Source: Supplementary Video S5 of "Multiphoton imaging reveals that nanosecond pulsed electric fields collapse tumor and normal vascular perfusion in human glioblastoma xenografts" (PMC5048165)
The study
The authors use multiphoton microscopy to image blood vessels in the chorioallantoic membrane (CAM) of shell-less Japanese quail embryos, with or without grafted human glioblastoma tumours, and test what a single 10 ns high-voltage electric pulse (about 35–45 kV/cm) does to them.

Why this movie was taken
It is one of the pulsed examples of the CAM's own vessels, with no tumour graft (case 3). Red is Rhodamine B-dextran 70 kDa injected into the bloodstream; it marks the inside of perfused capillaries and larger vessels. Single panel: a 3D rendering over time in a gridded box, field 500 × 500 × 350 µm. The pulse is given once, at t = 6 min, by two electrodes placed either side of the region. The methods give one image stack about every 5 min (2 µm z-steps); many movie frames are repeats. The printed clock runs from 0 to 23 min 47 s. Scale bar 80 µm. There is no unpulsed control in this movie.

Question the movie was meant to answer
Does the dye signal in the CAM change after a single pulse, and if so how, where and when, in capillaries and in larger vessels?

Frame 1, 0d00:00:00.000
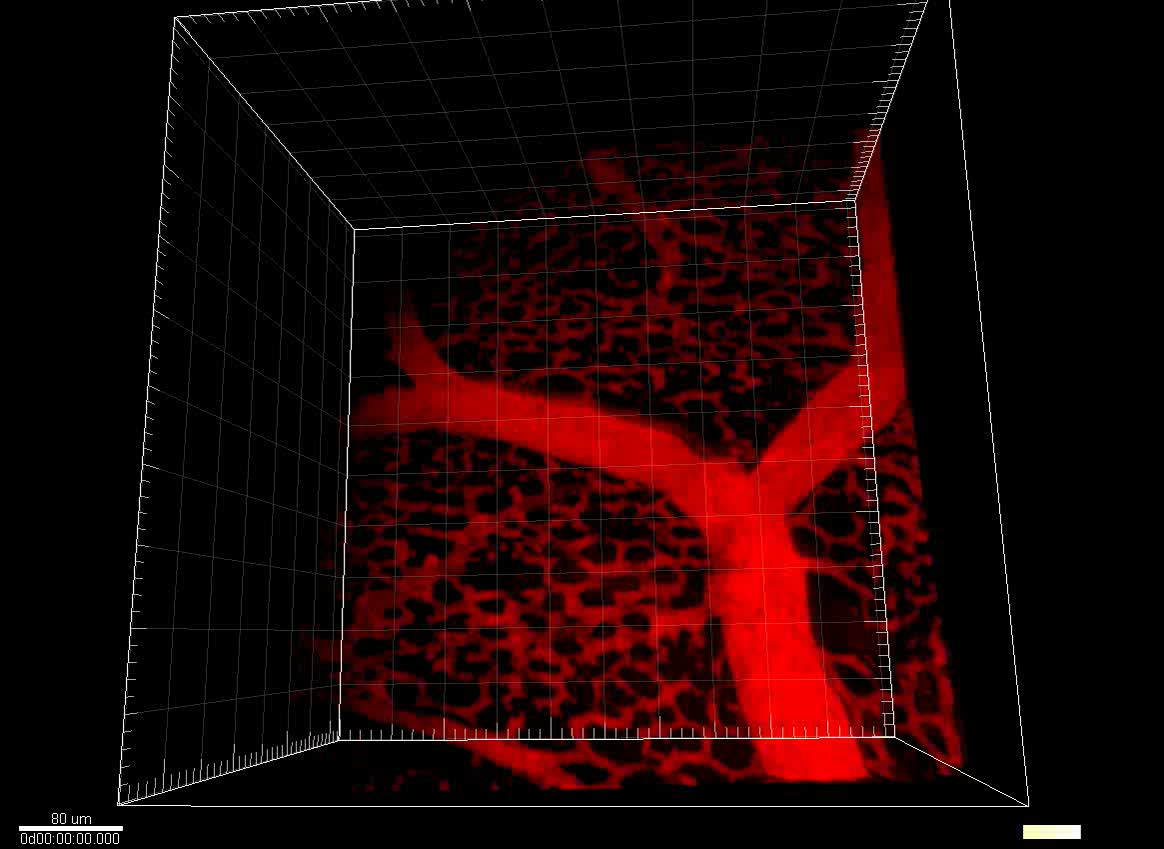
The chorioallantoic membrane is the quail embryo's breathing organ: blood delivered by allantoic vessels spreads through a dense, nearly flat capillary plexus just under the chorionic epithelium, exchanges gas across a very thin barrier, and drains back to the embryo. Rhodamine B-dextran travels in the plasma, and at 70 kDa it should be largely held in by intact endothelium, as it is for at least an hour in mouse skin (PMC4368817), so it reports both where plasma fills vessels and whether their walls hold.

Before the pulse, the bed is filled and its walls are largely holding. Plasma fills a trunk roughly 60-80 µm wide, its left and right branches, two smaller vessels (one opposite the trunk, one beyond the left branch) and a honeycomb of capillaries. The dark meshes are the avascular tissue between them, with only a faint signal in a few meshes hugging the trunk. The wide vessel outshines the capillaries probably because its lumen holds a deeper column of dye. A still frame cannot show flow direction, so I can't say whether it is an arteriole dividing or venules joining.

The 10 ns pulse can permeabilise cell and organelle membranes. Leakage should fill the meshes with dextran; constriction should narrow lumens; lost perfusion should empty or dim capillaries. With no unpulsed control, dye clearance or bleaching could also cause dimming.

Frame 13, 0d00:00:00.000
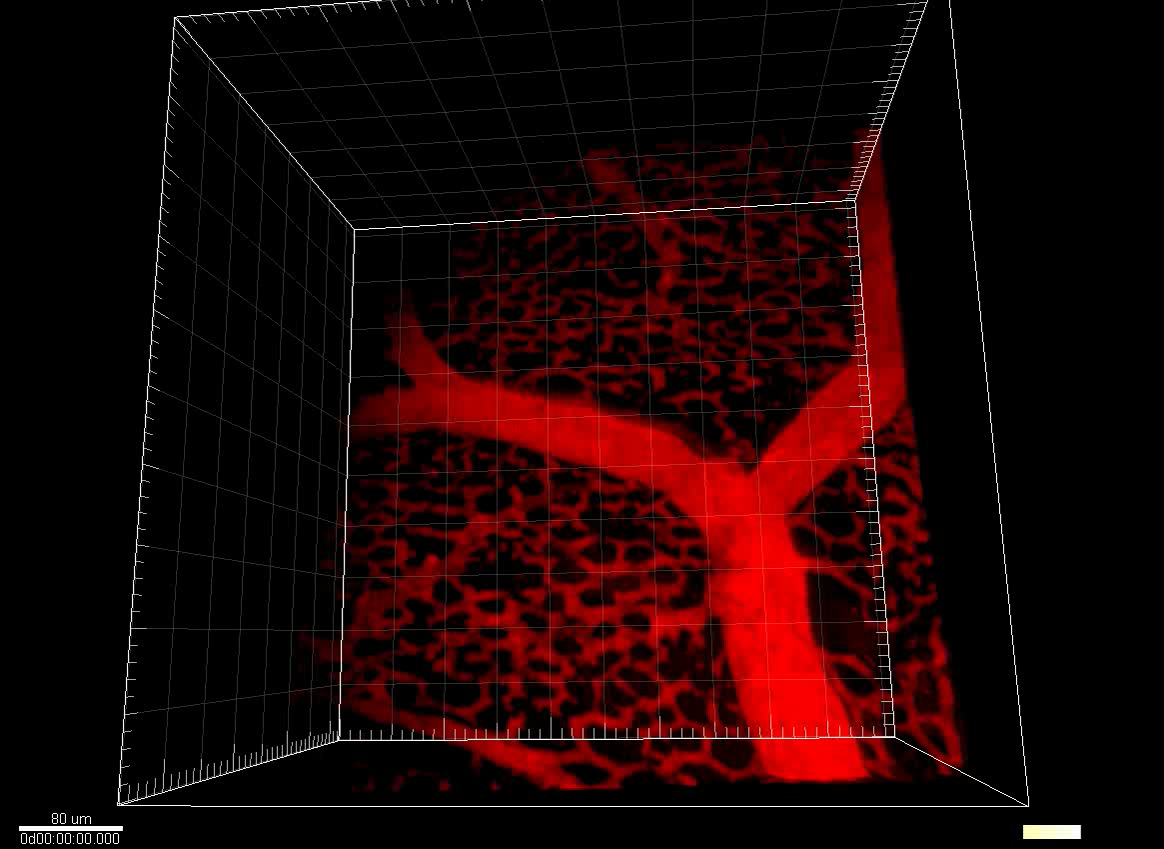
The bed has not changed, because no biological time has passed: the clock still reads zero and this is the same pre-pulse stack shown again. The branching vessel keeps its calibre and the capillary honeycomb keeps its closed loops, which offer plasma many parallel routes, so losing one short segment would not by itself mean that a region has lost perfusion.

The repeat can't tell us whether perfusion or wall tightness is steady before the pulse; only a second stack taken before 6 min could do that.

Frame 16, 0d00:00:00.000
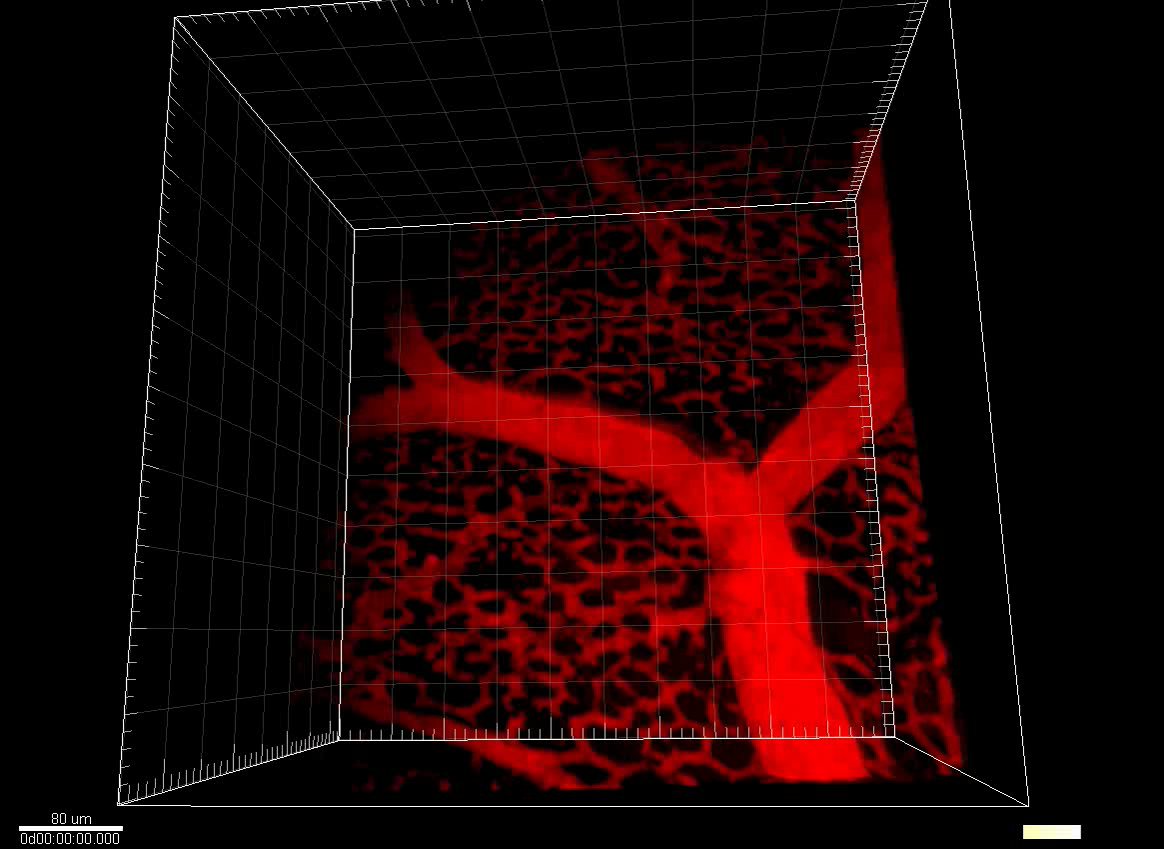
The bed again shows no change, and none could be expected: the clock still reads zero, so this is the same pre-pulse stack, with the same dye-filled trunk, branches and capillary loops. It adds nothing about whether flow or wall tightness is steady.

The faint dextran signal in a few meshes right beside the trunk sets the baseline for leakage. It could be out-of-focus light from the trunk's deep column of plasma, a dim capillary at another depth, or a little dextran that had already crossed the wall; one time point cannot separate these. Because it is there before the pulse, only a brightening or spread beyond these patches would count as new leakage. Most meshes farther out in the plexus are dark, which fits capillary walls that largely retain 70 kDa dextran.

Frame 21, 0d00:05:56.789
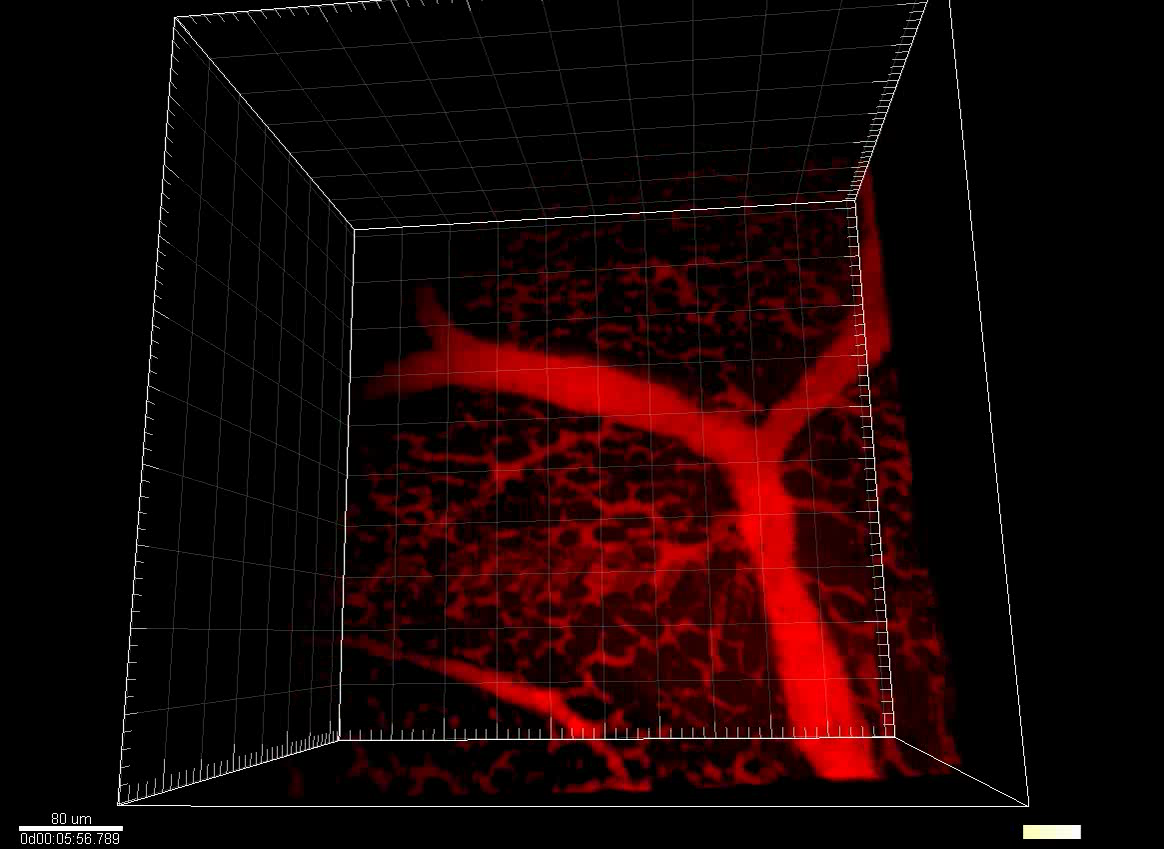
The trunk and its right branch have narrowed, and the capillary bed carries less plasma. The dye-filled lumen of the trunk is roughly a third narrower and that of the right branch about 40% narrower, while the left branch has lost only about a tenth. The left branch has not dimmed, so general clearance or bleaching of dextran explains this poorly. The capillary honeycomb is thinner and more broken across the whole field, and the small vessel beyond the left branch has lost most of its dye. A weak haze now fills meshes on both sides of the trunk, beyond the pre-pulse patches, suggesting some dextran leakage, though out-of-focus light could contribute.

The stamp is seconds before the nominal 6 min pulse, but a stack takes time to collect, so this one may include it. If so, calcium entering permeabilised smooth muscle could drive constriction; longer electroporation pulses constrict normal mouse skin vessels immediately (PMC3608732). A fall in blood pressure or inflow could instead let the vessels narrow passively. Either would reduce capillary filling downstream if the trunk is a feeding arteriole. The whole bed has also shifted, so mechanical disturbance or a changed depth could contribute.

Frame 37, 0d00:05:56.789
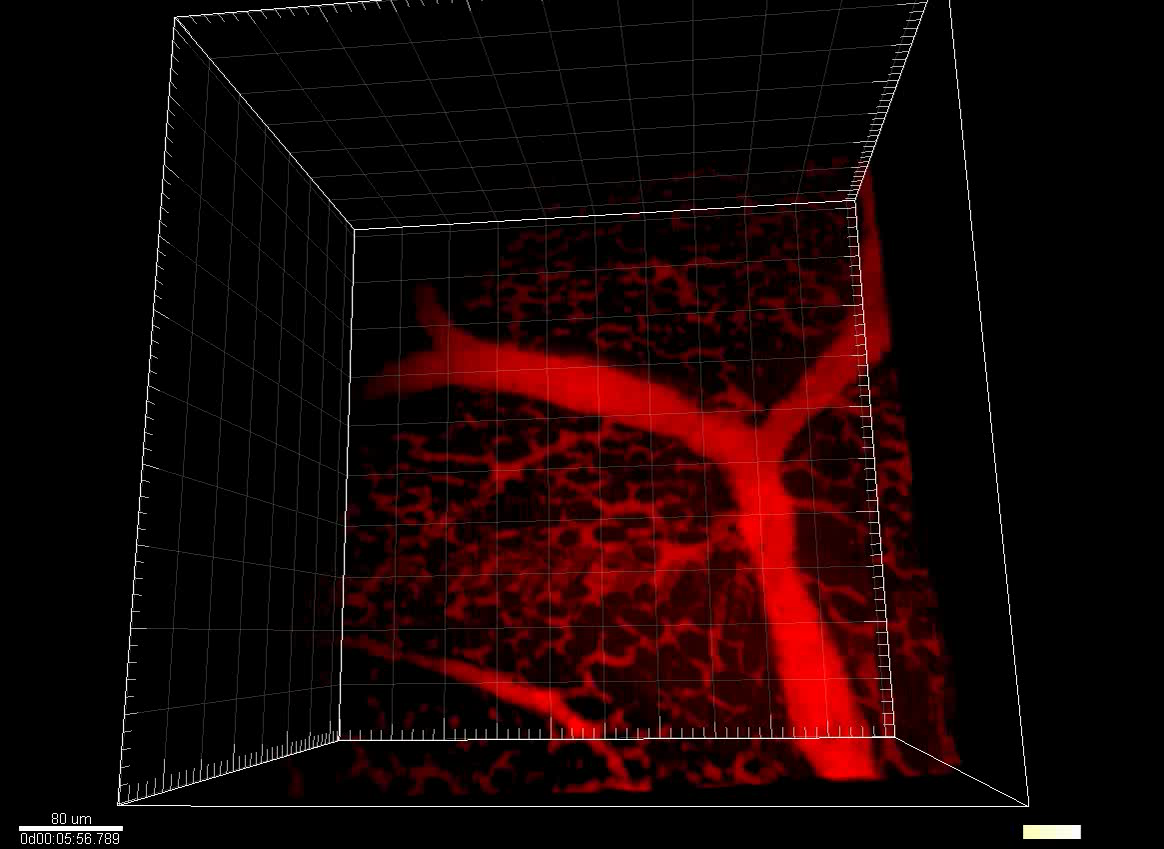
The bed shows no change here: the clock still reads 5 min 57 s, so this is the same stack shown again. It can't tell us whether the narrowing is still progressing, holding or reversing.

The narrowing is uneven along the trunk. The lumen is tightest just below the branch point and wider farther along, though perspective exaggerates the nearer end. A local tightening of this kind fits contraction of the wall somewhat better than a uniform fall in filling pressure, but the dextran shows only the lumen, not the muscle.

The faint dextran haze is patchy too. It lies in meshes flanking the trunk, while most meshes beyond the left branch stay dark. That would fit local leakage, but the trunk is also the brightest vessel and so the likeliest source of out-of-focus light. In the next stack, leaked dextran should spread or accumulate, whereas glare should simply follow the trunk's brightness.

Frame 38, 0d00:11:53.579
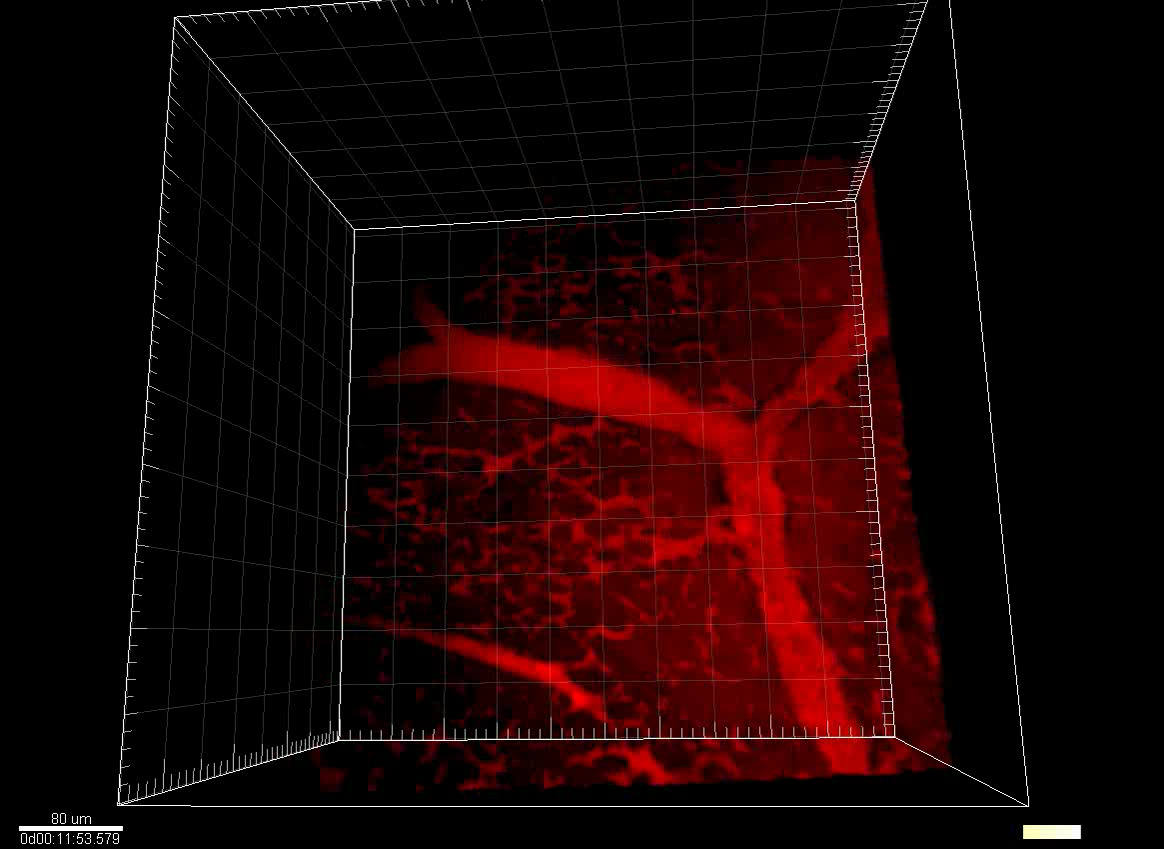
Dextran is now escaping from the bed and accumulating in the tissue, while the vessels hold less of it. A diffuse haze fills the meshes on both sides of the trunk and beyond the right branch. It rose as the trunk dimmed, so glare, which should track trunk brightness, no longer explains it well. A small dark pocket remains against the trunk just below the branch point, so dextran has not filled all of the tissue hugging that wall.

On the right-branch side, most capillary segments have vanished into the haze; on the other side of the trunk several survive. Where they vanished, the haze is dimmer than the capillaries were, so they have lost plasma dye as well as contrast, probably through leakage plus reduced inflow. The right branch and lower trunk look narrower still; the left branch keeps its calibre, and meshes farthest from the trunk stay dark, with some capillaries still filled. That gradient could reflect uneven field strength or local vessel sensitivity.

Opened endothelial junctions or grossly injured endothelial cells would both fit. Nanosecond-pulse pores alone fit less well: they are often too small even for small dyes (PMC7247012), far smaller than 70 kDa dextran.

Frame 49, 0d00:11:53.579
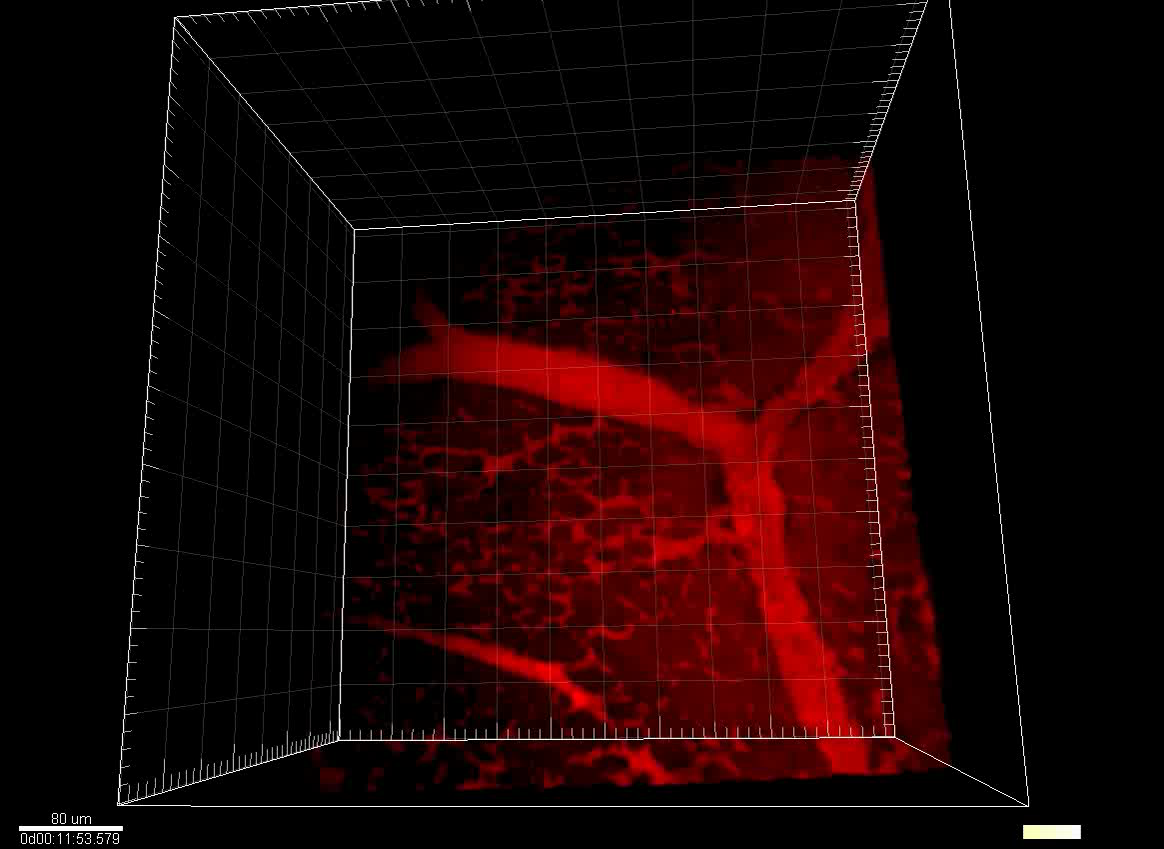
The bed shows no change: the clock still reads 11 min 54 s, so this is the same post-pulse stack and says nothing about whether leakage is continuing or slowing.

Capillary loss is lopsided around the trunk. On the right-branch side, an almost even haze of dextran has replaced the honeycomb, while on the other side several plasma-filled segments survive, including a short one that reaches the trunk below the branch point. Yet the haze beside the lower trunk is about as bright on that other side, so tissue there has received much dextran even where some capillaries stay filled. Those segments still hold dextran, although a still stack can't show whether blood is moving through them.

Whether the haze next spreads toward the darker far meshes would help show whether escaped dextran is diffusing through the tissue.

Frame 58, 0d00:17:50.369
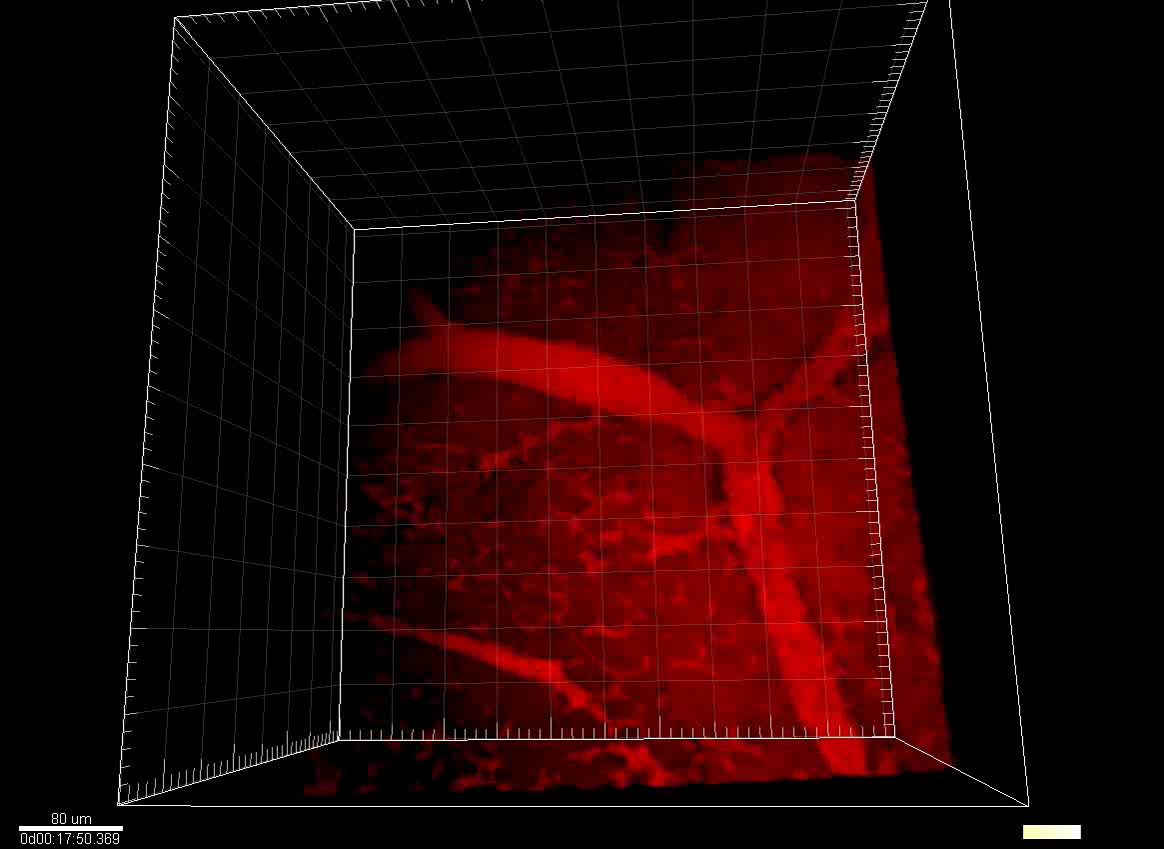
Dextran is still leaking into the tissue and has spread farther. The haze has brightened on both sides of the trunk, so this is more than redistribution of what had already escaped, and it now reaches meshes below and beyond the left branch that were dark six minutes ago. The meshes farthest from the trunk remain darkest. That advance fits diffusion of 70 kDa dextran, which can plausibly cover about 100 µm in this time, but local leaks along the way would look the same.

The larger vessels have changed little: the trunk and left branch stay bright and roughly hold their calibre, so narrowing has mostly levelled off. They have not reopened either, whereas mouse skin vessels begin to re-widen about 10 min after longer electroporation pulses (PMC3608732). Rising haze beside a trunk that has hardly brightened argues further against glare, bleaching or simple clearance. More capillary segments have faded into the haze, through lost contrast, lost plasma dye, or both.

The dark sliver against the upper trunk persists; a perivascular sheath could exclude dextran there, or that tissue may simply lack leaky capillaries. A narrow dark streak also stands out beyond the left branch, near where a small vessel was filled before the pulse. Haze now surrounds it, so it may be a vessel emptied of plasma.

